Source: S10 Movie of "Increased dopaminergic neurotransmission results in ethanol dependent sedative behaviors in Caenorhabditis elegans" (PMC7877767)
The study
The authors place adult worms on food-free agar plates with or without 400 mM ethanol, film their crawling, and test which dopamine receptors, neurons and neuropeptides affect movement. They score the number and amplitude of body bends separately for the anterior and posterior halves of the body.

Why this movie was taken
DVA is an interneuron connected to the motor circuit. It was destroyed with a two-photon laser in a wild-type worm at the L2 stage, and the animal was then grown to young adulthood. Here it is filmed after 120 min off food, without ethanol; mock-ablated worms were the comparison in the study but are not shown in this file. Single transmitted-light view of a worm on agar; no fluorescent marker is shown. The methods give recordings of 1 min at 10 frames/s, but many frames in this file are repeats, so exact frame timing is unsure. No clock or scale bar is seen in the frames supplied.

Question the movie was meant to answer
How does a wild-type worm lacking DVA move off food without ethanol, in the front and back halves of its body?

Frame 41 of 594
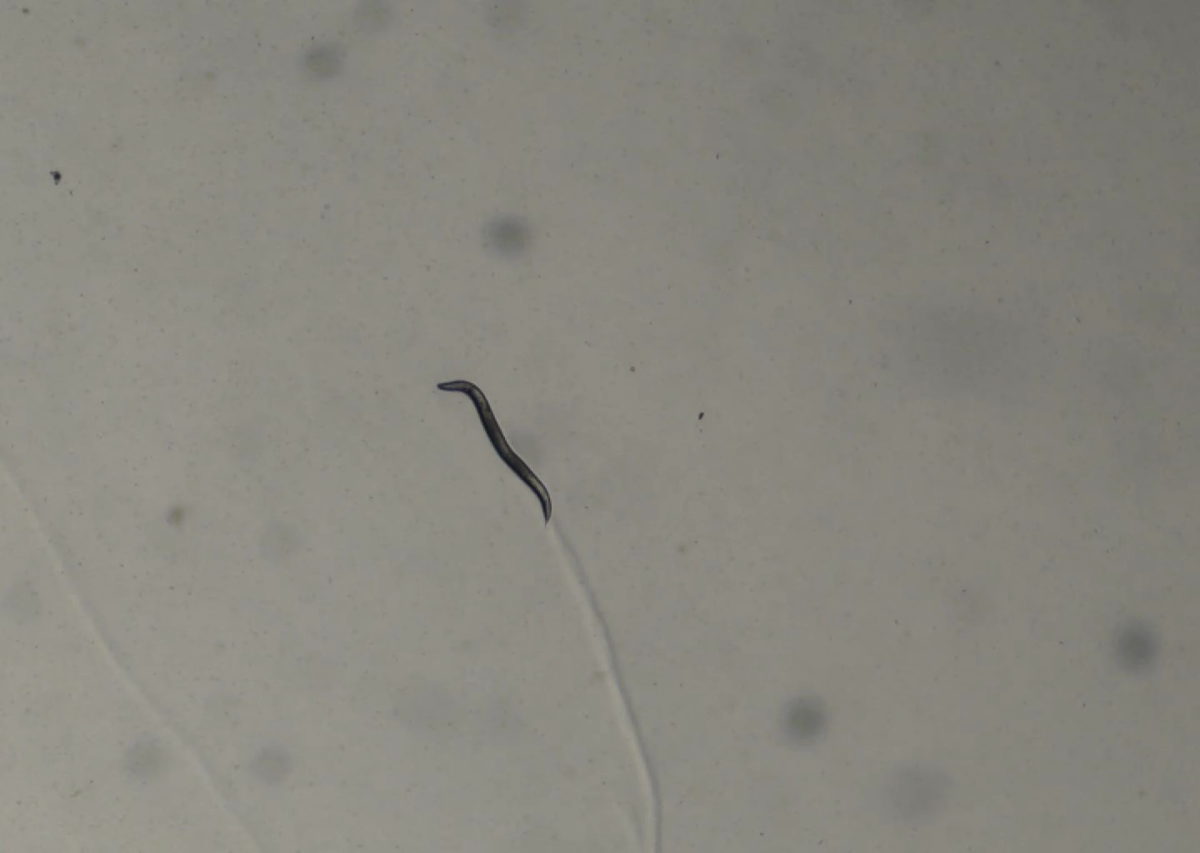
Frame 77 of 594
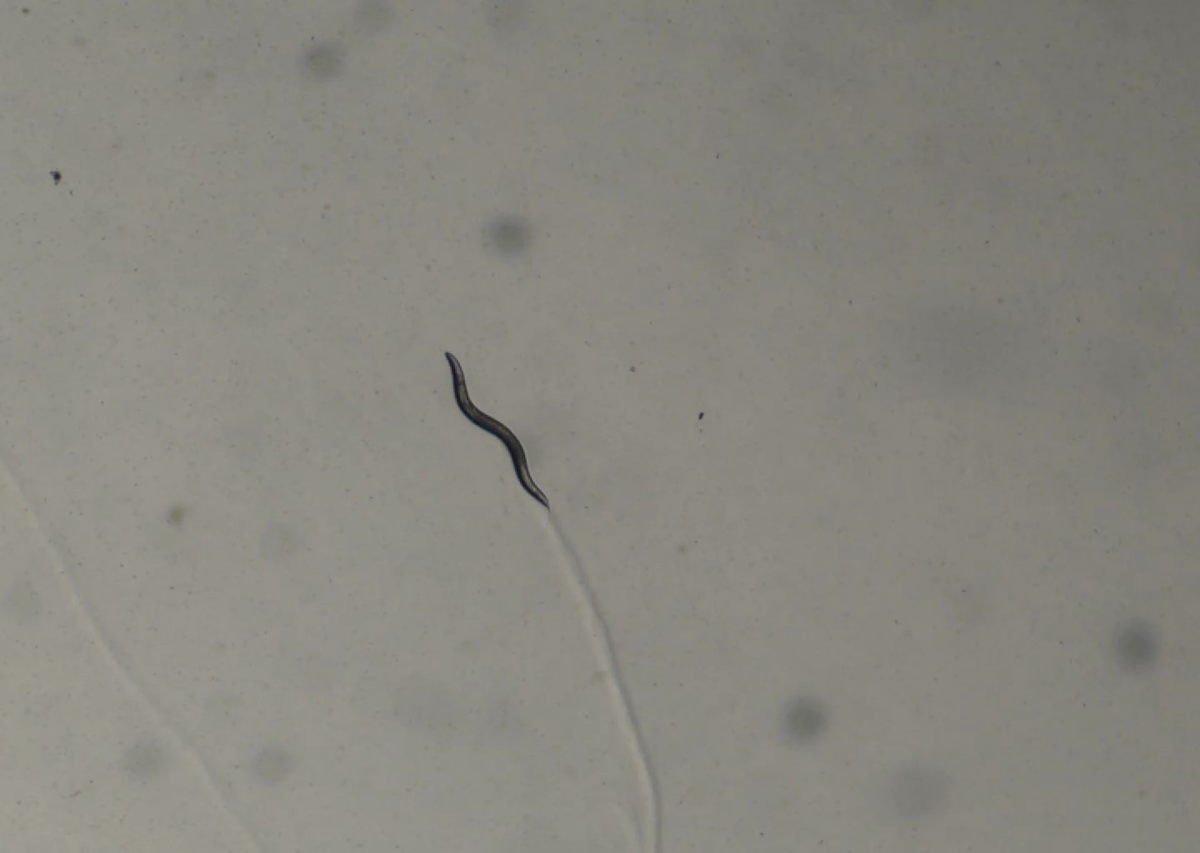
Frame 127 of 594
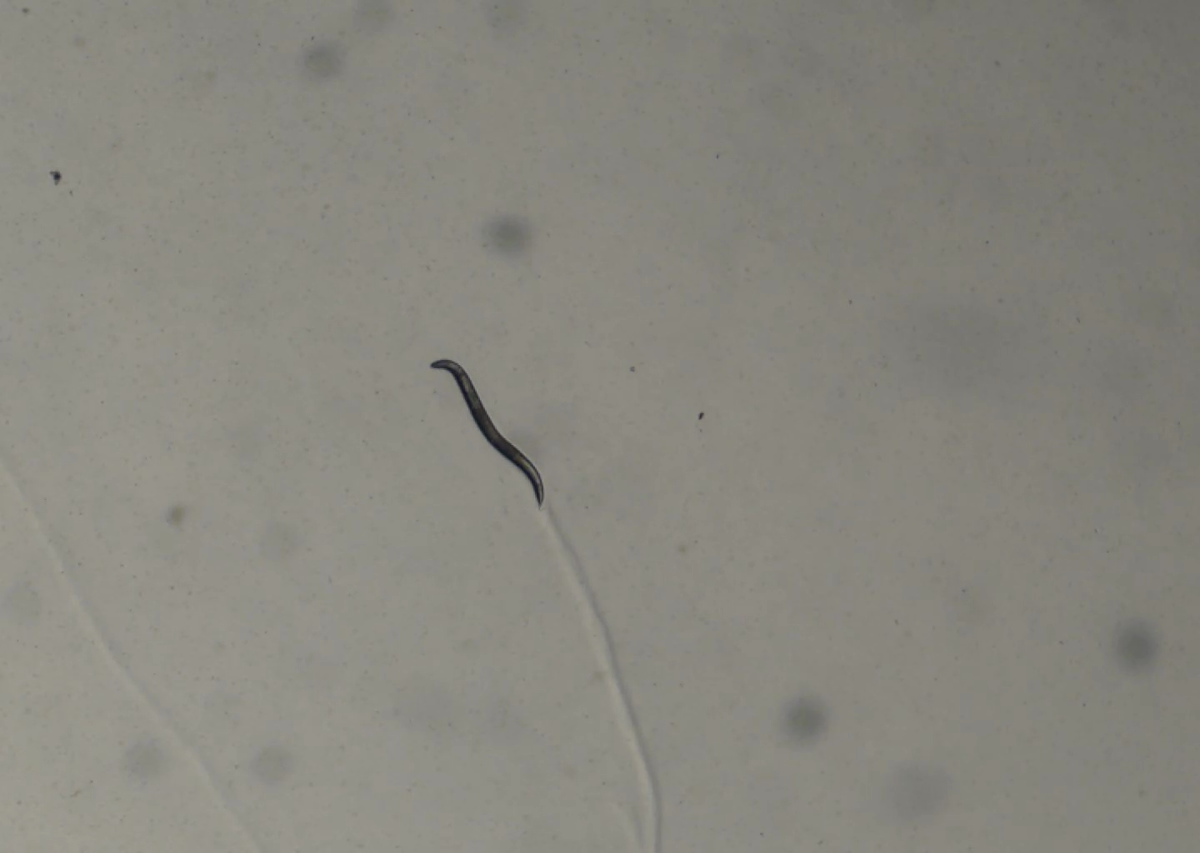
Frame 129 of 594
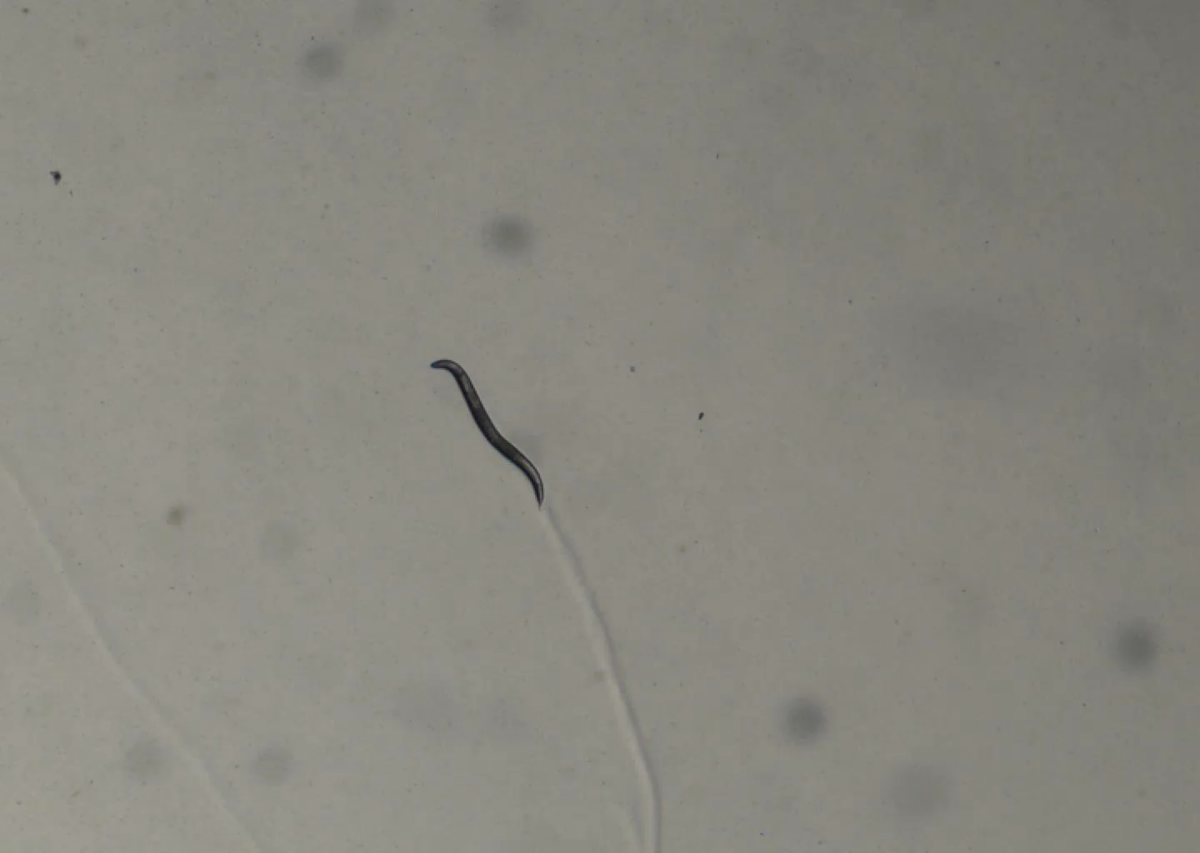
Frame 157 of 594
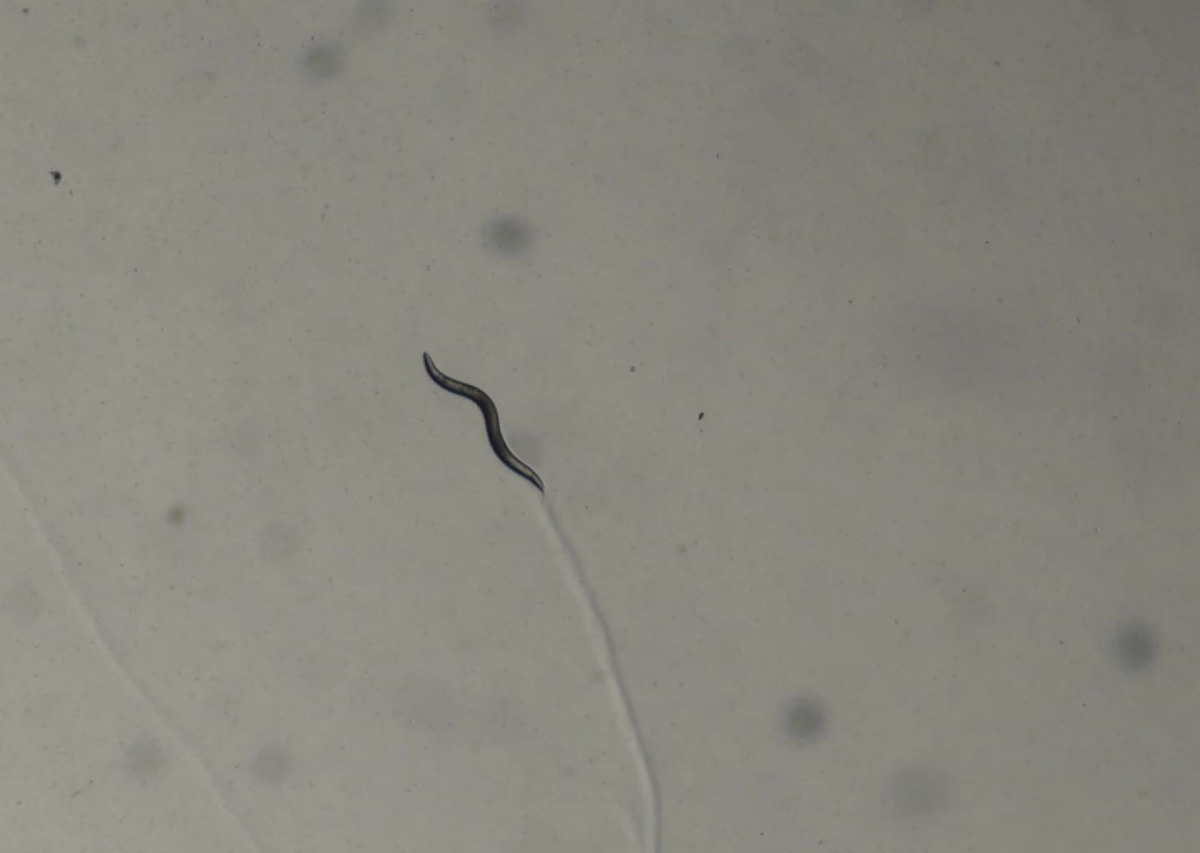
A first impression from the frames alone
Midbody flattening hits mainly one dorsoventral phase and is not random from cycle to cycle. The notes treat the uneven midbody depth as variability. Sorted by side, the flattened midbodies (about 41, 127, 195-208, 299, 377, 547) all belong to waves begun by head swings to the outer side of the path. Waves begun by swings to the inner side usually keep their depth in the midbody (77, 157-170, 331-339, 415, 491-508, 593; only moderate at 233). This suggests a fixed dorsoventral bias in midbody drive, stretch feedback or stiffness. It could also explain the puzzling count of fewer side changes in the midbody (about 10) than in the rear (about 13): a weak bend on one side may not cross zero curvature. The side pattern is seen in frames; the cause is inference. Dorsal and ventral cannot be told apart here, and DVA loss cannot be blamed without the mock control.

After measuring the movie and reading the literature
Worm's midbody bends more to one side
In one slowly crawling worm whose DVA nerve cell was destroyed, the middle of the body bent more deeply toward the inside of its curved path than toward the outside in 6 of 7 wave cycles; a static sideways curve added to an ordinary wave could explain much of this, and nothing shows that losing DVA caused it.

A crawling worm passes waves of bending from head to tail, alternating between its two sides. The first reader claimed that in this DVA-ablated worm the midbody flattens mainly in waves of one side. What is missing comes first: no mock control, no second DVA-ablated worm, no view of the vulva and no equally turning control is available, so cause and anatomical side are untested.

I traced the midline in the 200 unique images and plotted signed curvature along the body over time. At the midbody, bends toward the inner side of the path are deeper in 6 of 7 cycles: mean peak 3.25 against 1.20 (p=0.004; similar over nine tracing settings). Two outer waves barely cross zero or fail to, which fits the lower midbody count of side changes (10 against 12 in the rear). But the sorting is not clean. Frame 377 belongs to the deepest outer bend, some inner bends are shallow, and a brief reversal near frames 433-448 supplies one of the two weakest outer waves. Without that cycle the count is 5 of 6 and p=0.06.

Is one phase weak, or is a static curve added to a symmetric wave? After subtracting the mean midbody curvature the sides no longer differ significantly (2.57 against 1.88, p=0.38), and the share of time bent inward, 0.605, is near the 0.586 expected from a sinusoid plus an offset. The body axis turns at about 0.48 rad per body length travelled, similar to the midbody offset of 0.67. Evidence against: a residual remains in the same direction, larger before the reversal (3.1 against 1.9, p=0.29); the offset reverses sign in the anterior body; and the groove behind the worm is straighter. Seven cycles in one animal cannot separate the models.

The bias appears in 0 of 5 other movies: asymmetry indices lie between -0.08 and 0.06, against 0.48 here. So the method does not by itself create it. All but S7 were on ethanol, S7 was on dopamine, and the four with measured turning turned less.

The source paper scores one amplitude per half-body without side and reports lower counts and amplitudes after DVA ablation. The nearest paper opened shows dorsoventral bending bias from manipulating AS motor neurons. New here is only a local midbody case in one DVA-ablated worm.

Verdict: a real side bias in this worm, most likely (about 0.5) a postural offset linked to gentle turning. A DVA-dependent balance is not excluded but unlikely.

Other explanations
1. True one-sided weakness of wave gain in the midbody (motor drive, stretch feedback or stiffness), about 0.25. For: outer waves dip from about -4.3 at 20% to -1.55 at 50% and are -2.5 at 70%, while inner waves stay 2.6-3.4 (before 428). Against: residual asymmetry is not significant after offset subtraction; skew in the earliest window (0.58) falls to -0.21 in later ones and is matched in size by S4 (-0.60), whose peak asymmetry is near zero.
2. Chance run of cycles in one slow worm, about 0.2. For: n=7 pairs; rests partly on a reversal cycle; without it p=0.06. Half-movie offset/sd at 50% ranges from 0.11 to 0.50, and its low end lies within the other worms' range. Against: 6 of 7 in one direction; the upper end exceeds the largest size (0.29) in the four other worms tested, S1, S3, S4, S6.
3. Tracing, lighting or repeated-frame artefact, <0.05. Against: result unchanged over 9 segmentation settings; duplicates removed; S4, also 1200x853 with a similar background, gives no offset.
4. DVA loss as the cause: cannot be tested here; no mock control, one animal.

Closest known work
Nearest: PMC6173582 (opened by keyword), AS motor neurons: photoactivation biases bending dorsally, increases mean bending along the body and makes worms circle; silencing or ablation biases ventrally. Same: a dorsoventral bias in bending as a measurable state; differs: imposed, whole-body, different neurons.
PMC3818405 (opened by keyword), off-food trajectories: paths between sharp turns are gently curving segments. Same: gentle curving off food; differs: path level, no body-position depth, no DVA loss.
PMC3391229 (opened by keyword), piecewise-harmonic curvature: depth variations change the overall direction of the path. Same: uneven bend depth and turning are linked; differs: assumes the body follows its own trail, whereas this worm slips strongly.
PMC8626090 (opened by keyword), NLP-12 from DVA acts on CKR-1/CKR-2: promotes bend amplitude and turning; ckr-2 loss reduces bend depth. Same circuit; in the passages read, no one-sided midbody effect.
PMC12393025 (opened by keyword): a tracker whose abstract says it takes user-identified dorsal and ventral sides; nothing on DVA in the passage read.
PMC4148232 (abstract only): dopamine-DVA-NLP-12 pathway.
Left as new: only that one DVA-ablated worm shows this bias locally at the midbody, opposite in sign to the anterior body.

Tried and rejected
Segmentation bias (9 settings, unchanged). Repeated frames (removed). Splice near frame 440 (rejected: smooth 7 px backward motion). Whole-body turn as the entire explanation (rejected as complete: anterior offset has the opposite sign; groove kL only about 0.2). Shape skew as proof of one-sided gain (rejected: S4 has equal skew). First tracking of S7 followed debris and was discarded (redone).

